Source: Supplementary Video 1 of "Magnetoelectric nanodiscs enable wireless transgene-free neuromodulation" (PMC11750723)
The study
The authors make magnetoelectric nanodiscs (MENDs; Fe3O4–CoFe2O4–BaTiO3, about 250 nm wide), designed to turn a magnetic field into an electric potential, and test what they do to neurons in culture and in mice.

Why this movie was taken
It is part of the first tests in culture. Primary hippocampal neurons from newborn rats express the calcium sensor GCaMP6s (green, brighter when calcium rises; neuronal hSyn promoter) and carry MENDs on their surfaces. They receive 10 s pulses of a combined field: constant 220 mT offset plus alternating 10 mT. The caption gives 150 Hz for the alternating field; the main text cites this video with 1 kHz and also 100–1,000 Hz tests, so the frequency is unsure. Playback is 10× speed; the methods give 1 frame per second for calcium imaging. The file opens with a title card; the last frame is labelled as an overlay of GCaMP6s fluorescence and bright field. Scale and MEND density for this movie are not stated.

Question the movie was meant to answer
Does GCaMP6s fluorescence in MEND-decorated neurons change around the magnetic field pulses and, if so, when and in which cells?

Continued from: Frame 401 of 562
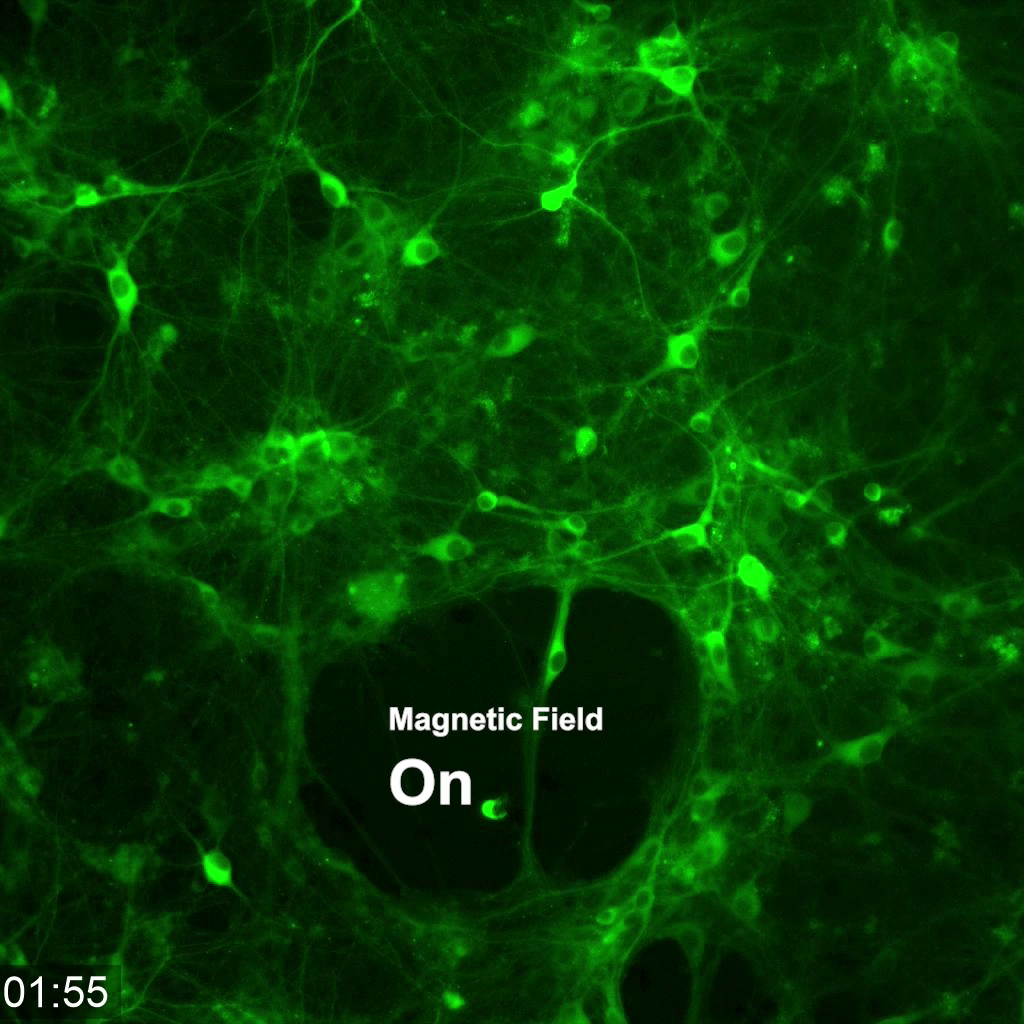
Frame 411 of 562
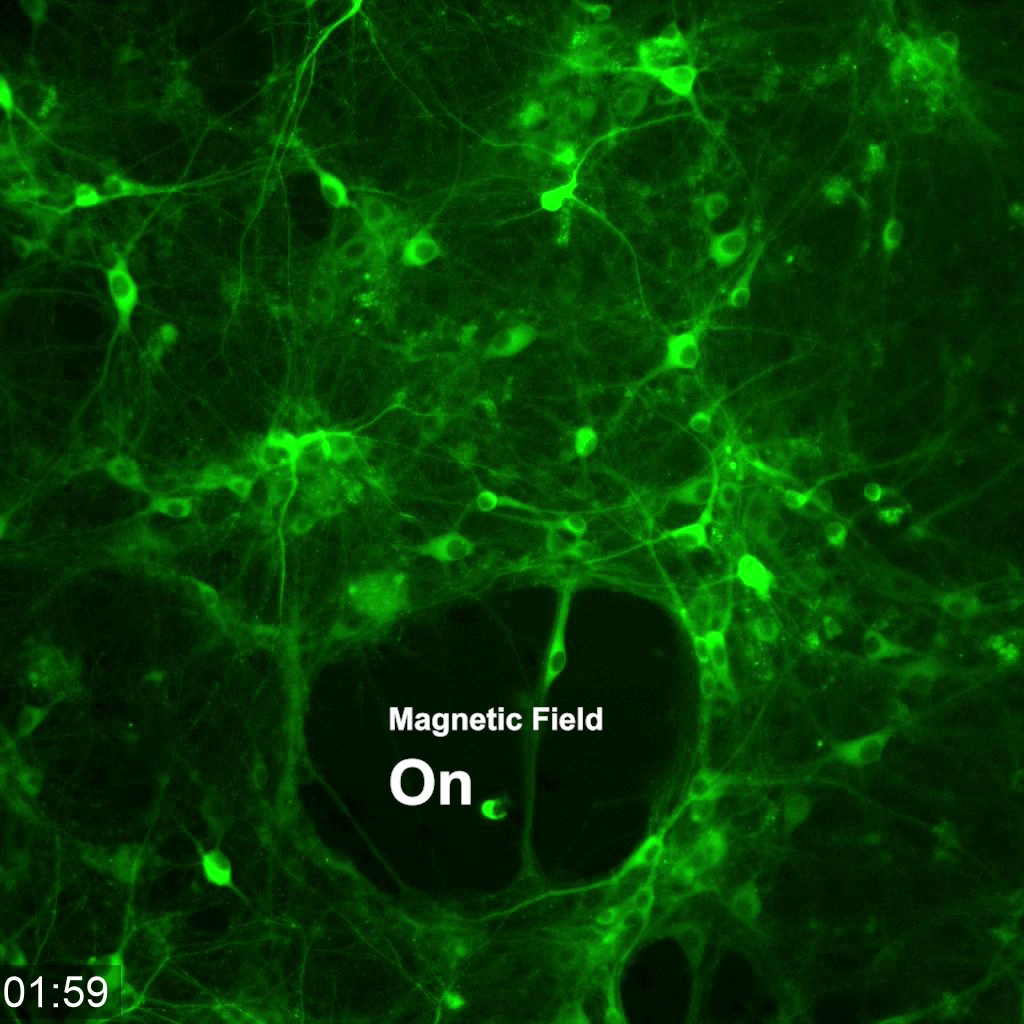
A subset of the network fires two brief, modest bursts late in the third pulse, at 01:56 and again at 01:58, about 6 and 8 s after onset. In the first, GCaMP6s rises in the process descending from the left-hand cluster, in neurites and small somata along the gap's right and lower edges, in cells at the left border and in scattered fine neurites. Signal falls at 01:57, then the cluster process, the gap-rim neurites and a process at the culture's upper border rise a second time before fading at 01:59. Shared glutamatergic drive probably made these cells spike together, and the quick repeat suggests their synapses were not exhausted. Most large somata, including the one in the bundle, keep dim nuclei, so no culture-wide recruitment has followed.

These are largely the same pathways that fired at 00:20 with no field marked, and not those of the two large bursts. The network can therefore produce this event unprompted. It also comes 37 s after the last large burst, but because a different ensemble is firing, that match is weak evidence for one rhythm. Field-driven depolarisation could still have tipped excitable cells over threshold. The 9–12 s lag of the large bursts is only now being reached, so a larger delayed burst remains possible.

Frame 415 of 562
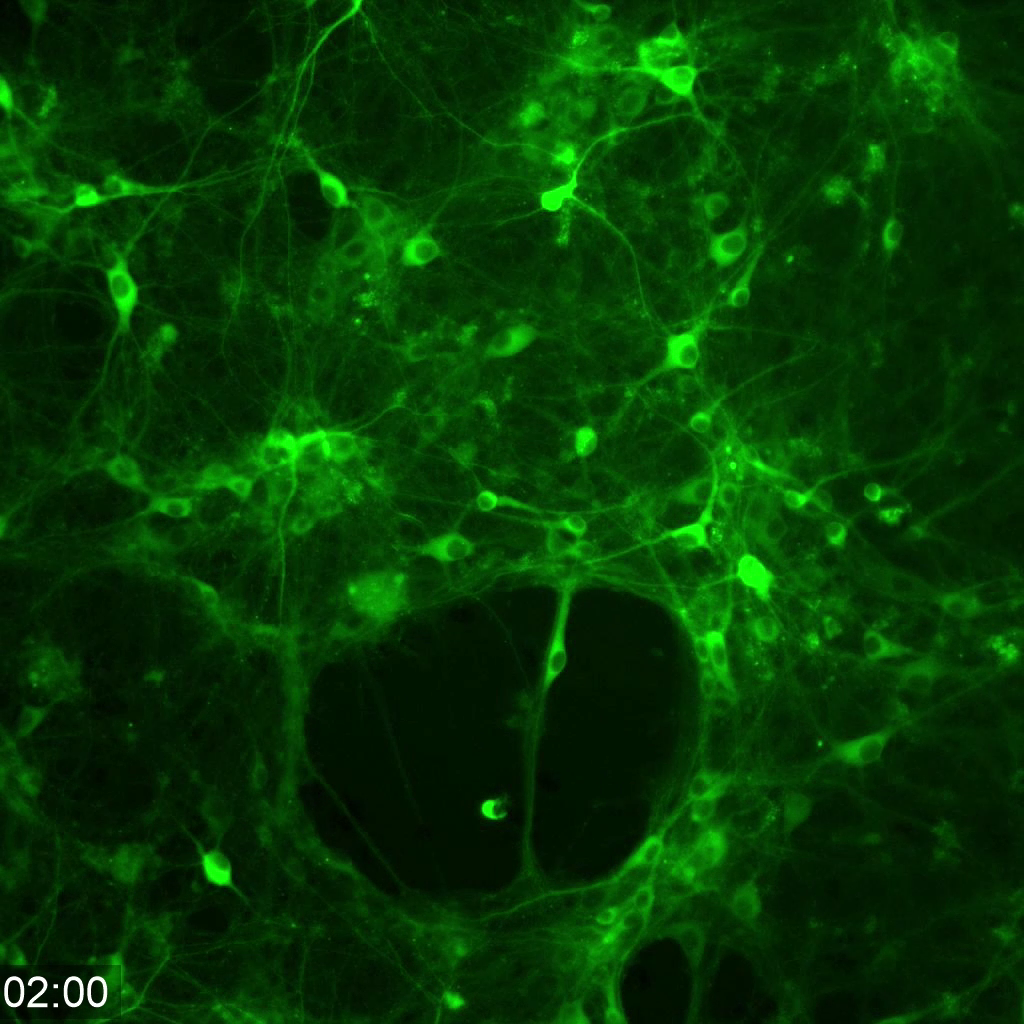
The third pulse ends with the network calm again: as the field label disappears between 01:59 and 02:00, no soma, arbor or bundle shows a new GCaMP6s rise. The neurons recruited at 01:56 and 01:58 are still clearing calcium, with the process below the left-hand cluster and neurites along the gap's lower edge dimming, while the bundle soma keeps its dim nucleus.

Switching the field off therefore causes no immediate, strong excitation, though at most about a second has been sampled. The first large burst came about 2 s after its label went, so a delayed one remains possible until about 02:02. The recent partial bursts may have left some synapses depressed or inhibition raised, which could weaken or postpone recruitment. If none follows, a response to every pulse would have to include modest bursts the network also makes unprompted.

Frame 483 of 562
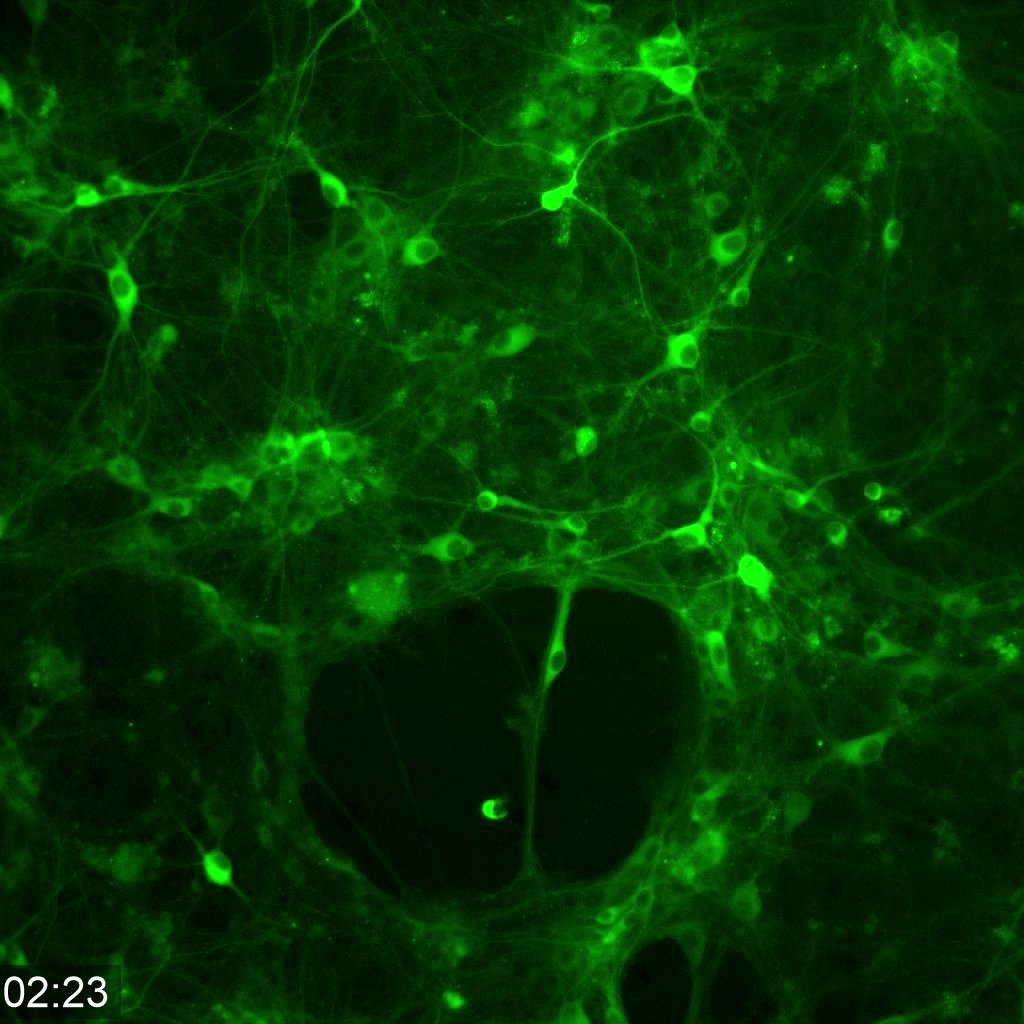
The neurons finish clearing the third-pulse bursts and return to rest, and the delayed culture-wide burst that seemed possible until about 02:02 does not appear. By 02:04 the process below the left-hand cluster has returned to its resting signal and the neurites along the gap's lower edge have dimmed. Somata, bundle and arbors then hold steady to 02:23, with no field marked and no further population burst, large or brief.

The third pulse therefore brought only partial recruitment, perhaps because residual inhibition limited spread, or because the ensemble that fires the large bursts was not driven to threshold. Counting those partial bursts, lags from pulse onset shorten from about 12 to 9 to 6 s, as a free-running 37 s rhythm against pulses about 40 s apart would do; progressively easier triggering by the field would also fit. Both readings mix two different ensembles, however. For the large-burst ensemble alone, a strict 37 s rhythm should have produced a large burst near 01:56 and a fixed 9–12 s lag one near 01:59–02:02, and neither came. If another pulse comes near 02:30, a burst near 02:33 would revive the rhythm, and one around 02:39–02:42 the original lag.

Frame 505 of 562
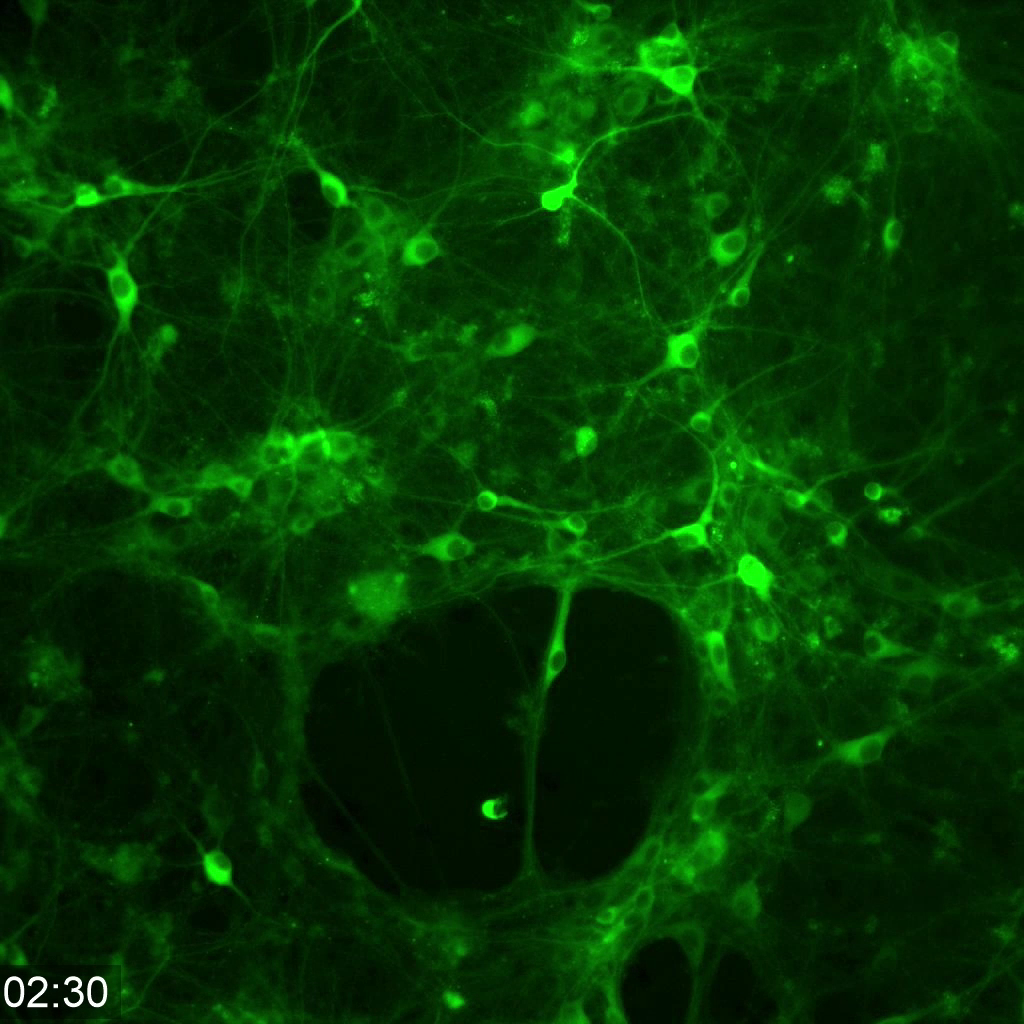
The network stays at rest from 02:23 to 02:30: somata, fine neurites, the bundle and the many-branched neuron hold their GCaMP6s level, and many somata, including the one in the bundle, keep a dim nucleus inside a bright rim. Calcium entry and extrusion are probably balanced, and no neuron shows a clear transient above the flicker between frames. Single spikes could still be missed.

More than 30 s have passed since the third-pulse bursts, ample time for their calcium to be cleared and probably for most vesicle pools to refill, so residual depression would be a weak excuse if the network ignored another pulse. The large-burst ensemble has now been silent for about 70 s, nearly twice its one earlier interval, so it does not keep a strict 37 s rhythm; irregular spontaneous firing remains possible. No field label is visible at 02:30, so if a fourth pulse comes, it will meet a quiet network, as the earlier ones did.

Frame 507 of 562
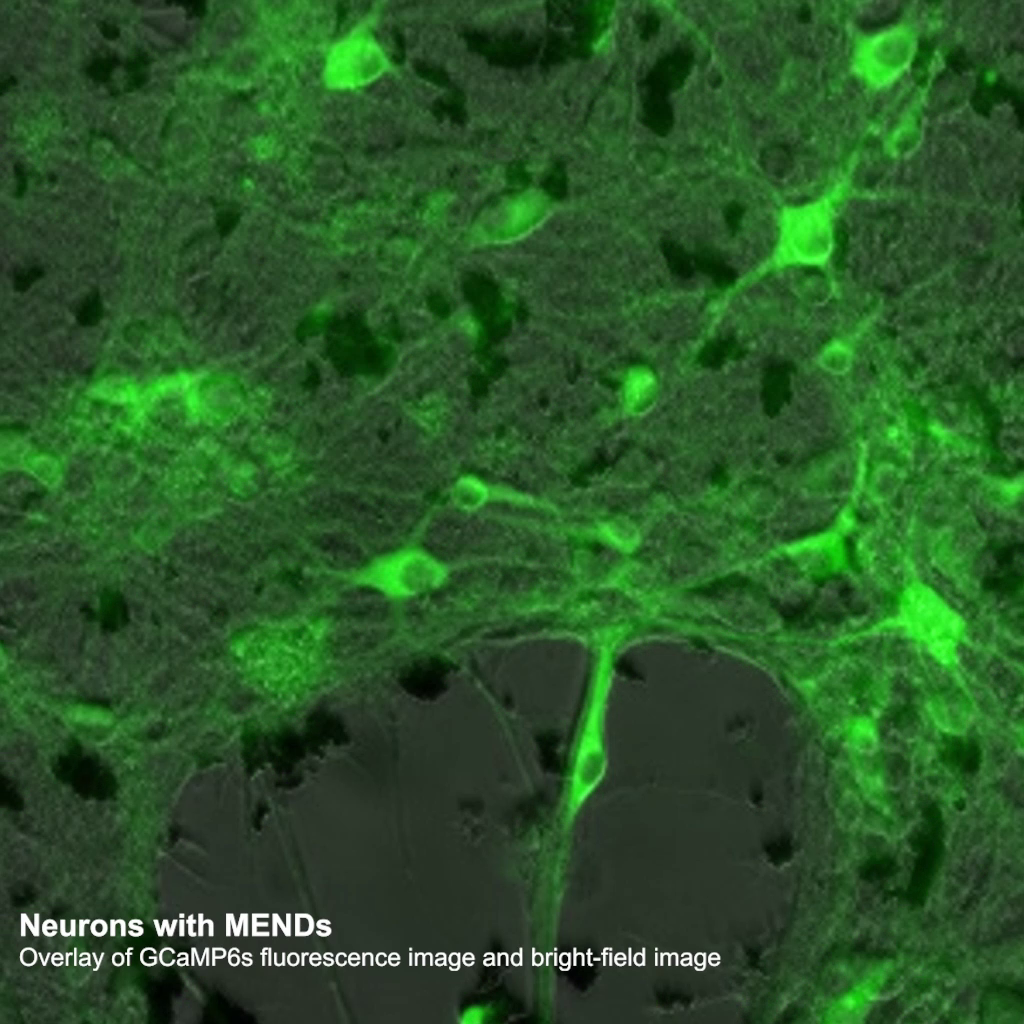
The neurons share their surface with dark, irregular clumps, which are probably aggregates of MENDs; individual 250 nm discs would be too small to pick out here, and some clumps could be debris. In this magnified overlay of the same culture, many clumps lie over neurites and others sit near somata, including between the triangular neuron and the brightly glowing soma at the gap's upper right. Others rest along the gap's rim and on its floor, so binding looks patchy and not confined to neurons. Contact would therefore differ between cells, and any field-driven depolarisation would probably begin in a few and spread through synapses. Clumps are scattered widely, so they do not obviously explain why one ensemble fired the large bursts and another the small ones. My statement that the nanodiscs cannot be identified now holds only for single discs.

Bright field also shows thin fibres crossing the gap and dense texture between labelled cells, probably weakly expressing processes or glia.

The overlay carries no clock, so its brightness says nothing about calcium. With the timed view ending at 02:30, before a fourth pulse could be seen, spontaneous and field-triggered bursting remain unseparated.

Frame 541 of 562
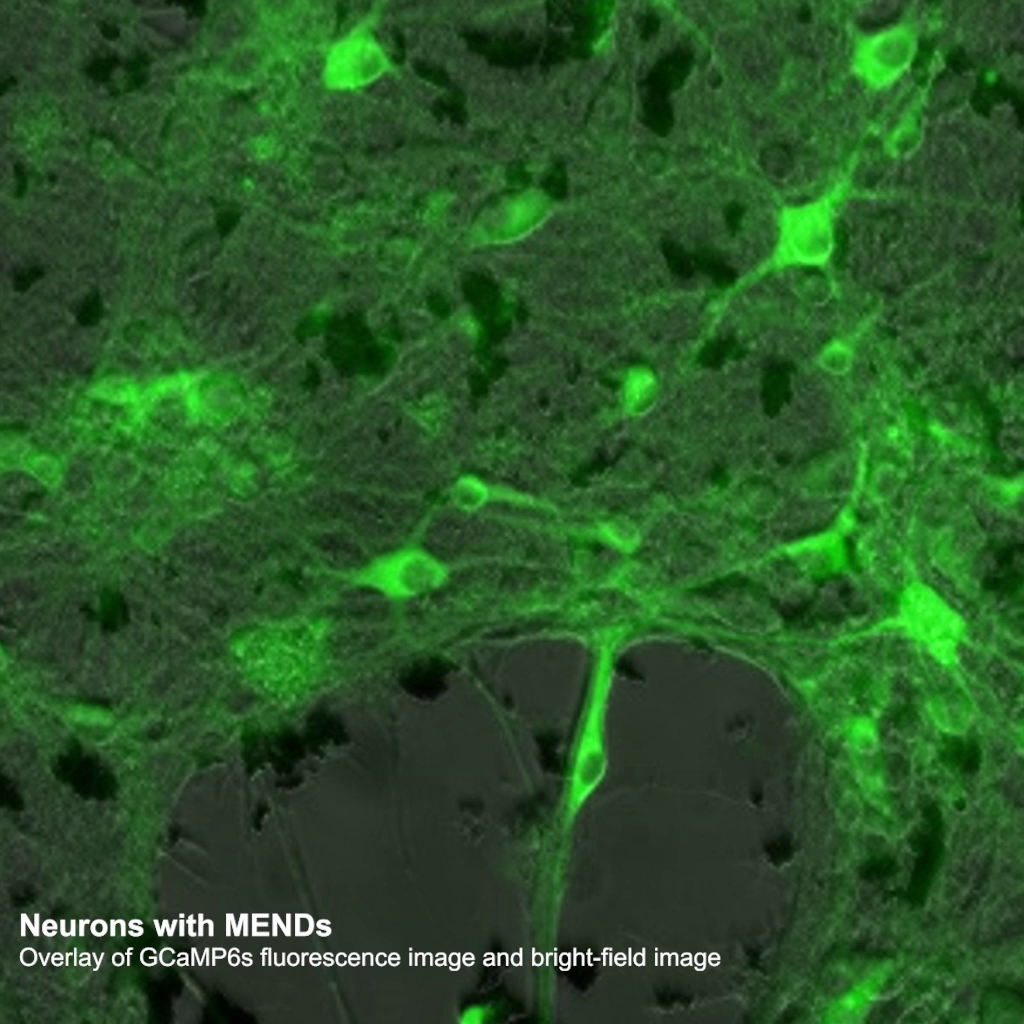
The neurons and the dark clumps, probably MEND aggregates, do not change here: somata, neurites, the bundle and every clump match the previous view, which is one still overlay held on screen. This stillness therefore says nothing about whether the cells are quiet or the clumps stay attached.

The timed recording leaves the answer partial. No pulse brought an immediate widespread calcium rise. A culture-wide burst began about 2 s after the first pulse and another late in the second, while the third brought two single-cell transients and two partial bursts. The partial bursts used largely the same pathways that fired at 00:20 with no field marked. Slow, field-driven depolarisation amplified by synapses could produce the large bursts, but so could spontaneous bursting. Separating them would need the same cells without MENDs or field, more pulses at irregular intervals, and synaptic blockers to reveal any directly driven neurons. Companion recordings from the same study supply part of this: with glutamate receptors blocked by CNQX and AP5, another culture still brightened within about a second of two of three 2 s pulses, but it also burst between pulses.

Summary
Hippocampal neurons here share a synaptic network in which spikes open calcium channels, GCaMP6s reports the calcium, and pumps and exchangers clear it. Recurrent glutamate excitation probably spreads firing between cells, while inhibition, vesicle depletion or potassium currents may end it. The culture was mostly quiet until one neuron brightened by 00:18 and a brief burst in a spread-out subset followed at 00:19–00:20, with no field marked. The first marked pulse (00:30–00:40) passed quietly, then a culture-wide burst rose from 00:42 to 00:44. Fine neurites had mostly cleared by 00:50, and most somata by 00:55. One neuron fired alone at 01:07. During the second pulse (01:10–01:20), the network stayed quiet until another culture-wide burst began at 01:19; recovery took about 10 s. One neuron fired alone at 01:36. The third pulse (01:50–02:00) brought transients in two neurons at 01:52–01:53 and partial bursts at 01:56 and 01:58. The network then rested until 02:30. The closing overlay shows patchy dark clumps, probably MEND aggregates, among the cells.

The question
The movie answers partly. GCaMP6s changed strongly around the pulses, but never immediately or widely at onset. Nearly the whole culture rose about 2 s after the first pulse (frame 187, following the quiet pulse in frame 179) and late in the second (frame 301), about 12 and 9 s after onset; only a subset rose during the third (frame 411), from about 6 s. Both large bursts fell within 12 s of a pulse onset, in windows that cover about a quarter of the recording, which is suggestive but rests on two events. Slow field-driven depolarisation amplified by synapses could explain them. The third-pulse bursts are weaker evidence, because largely the same pathways fired unprompted (frame 121). In companion recordings of other cultures, rises followed the first four 2 s pulses within about 2–4 s, so the long lags here are not typical; those cultures also burst between pulses. Three pulses, no control without MENDs or field, and unmeasured MEND load leave causation unproven.

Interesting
1. Large and small bursts used different ensembles. The two large bursts began in almost the same pattern (correlation 0.93), and the three small ones resembled each other (0.54–0.72), but the two kinds shared little (0.17 or less). The process below the left-hand cluster stood out only in small bursts. Separate ensembles, perhaps including interneurons, could compete. Fairly sure of the difference, unsure of identity. Test with interneuron labels and GABA-receptor blockade.

2. Single members of the large-burst ensemble fired alone at 01:07, at 01:36 and, with the field on, at 01:52–01:53 without igniting it. Culture-wide bursts may need several such cells active together, which a field could supply by depolarising many at once. Sure of the isolated firing, unsure of the threshold. Test with faster imaging, clump mapping, and stimulating known numbers of these neurons.

3. The many-branched neuron's soma glowed throughout even at rest, yet it joined both large bursts and its dendrites recovered. Heavy or nuclear reporter, which other work links to neuronal damage (PMC5904127), may therefore coexist with useful excitability. Fairly sure it functions, unsure why it glows, because the display is clipped there. Test with a co-expressed calcium-insensitive marker, nuclear stain and patch recording.

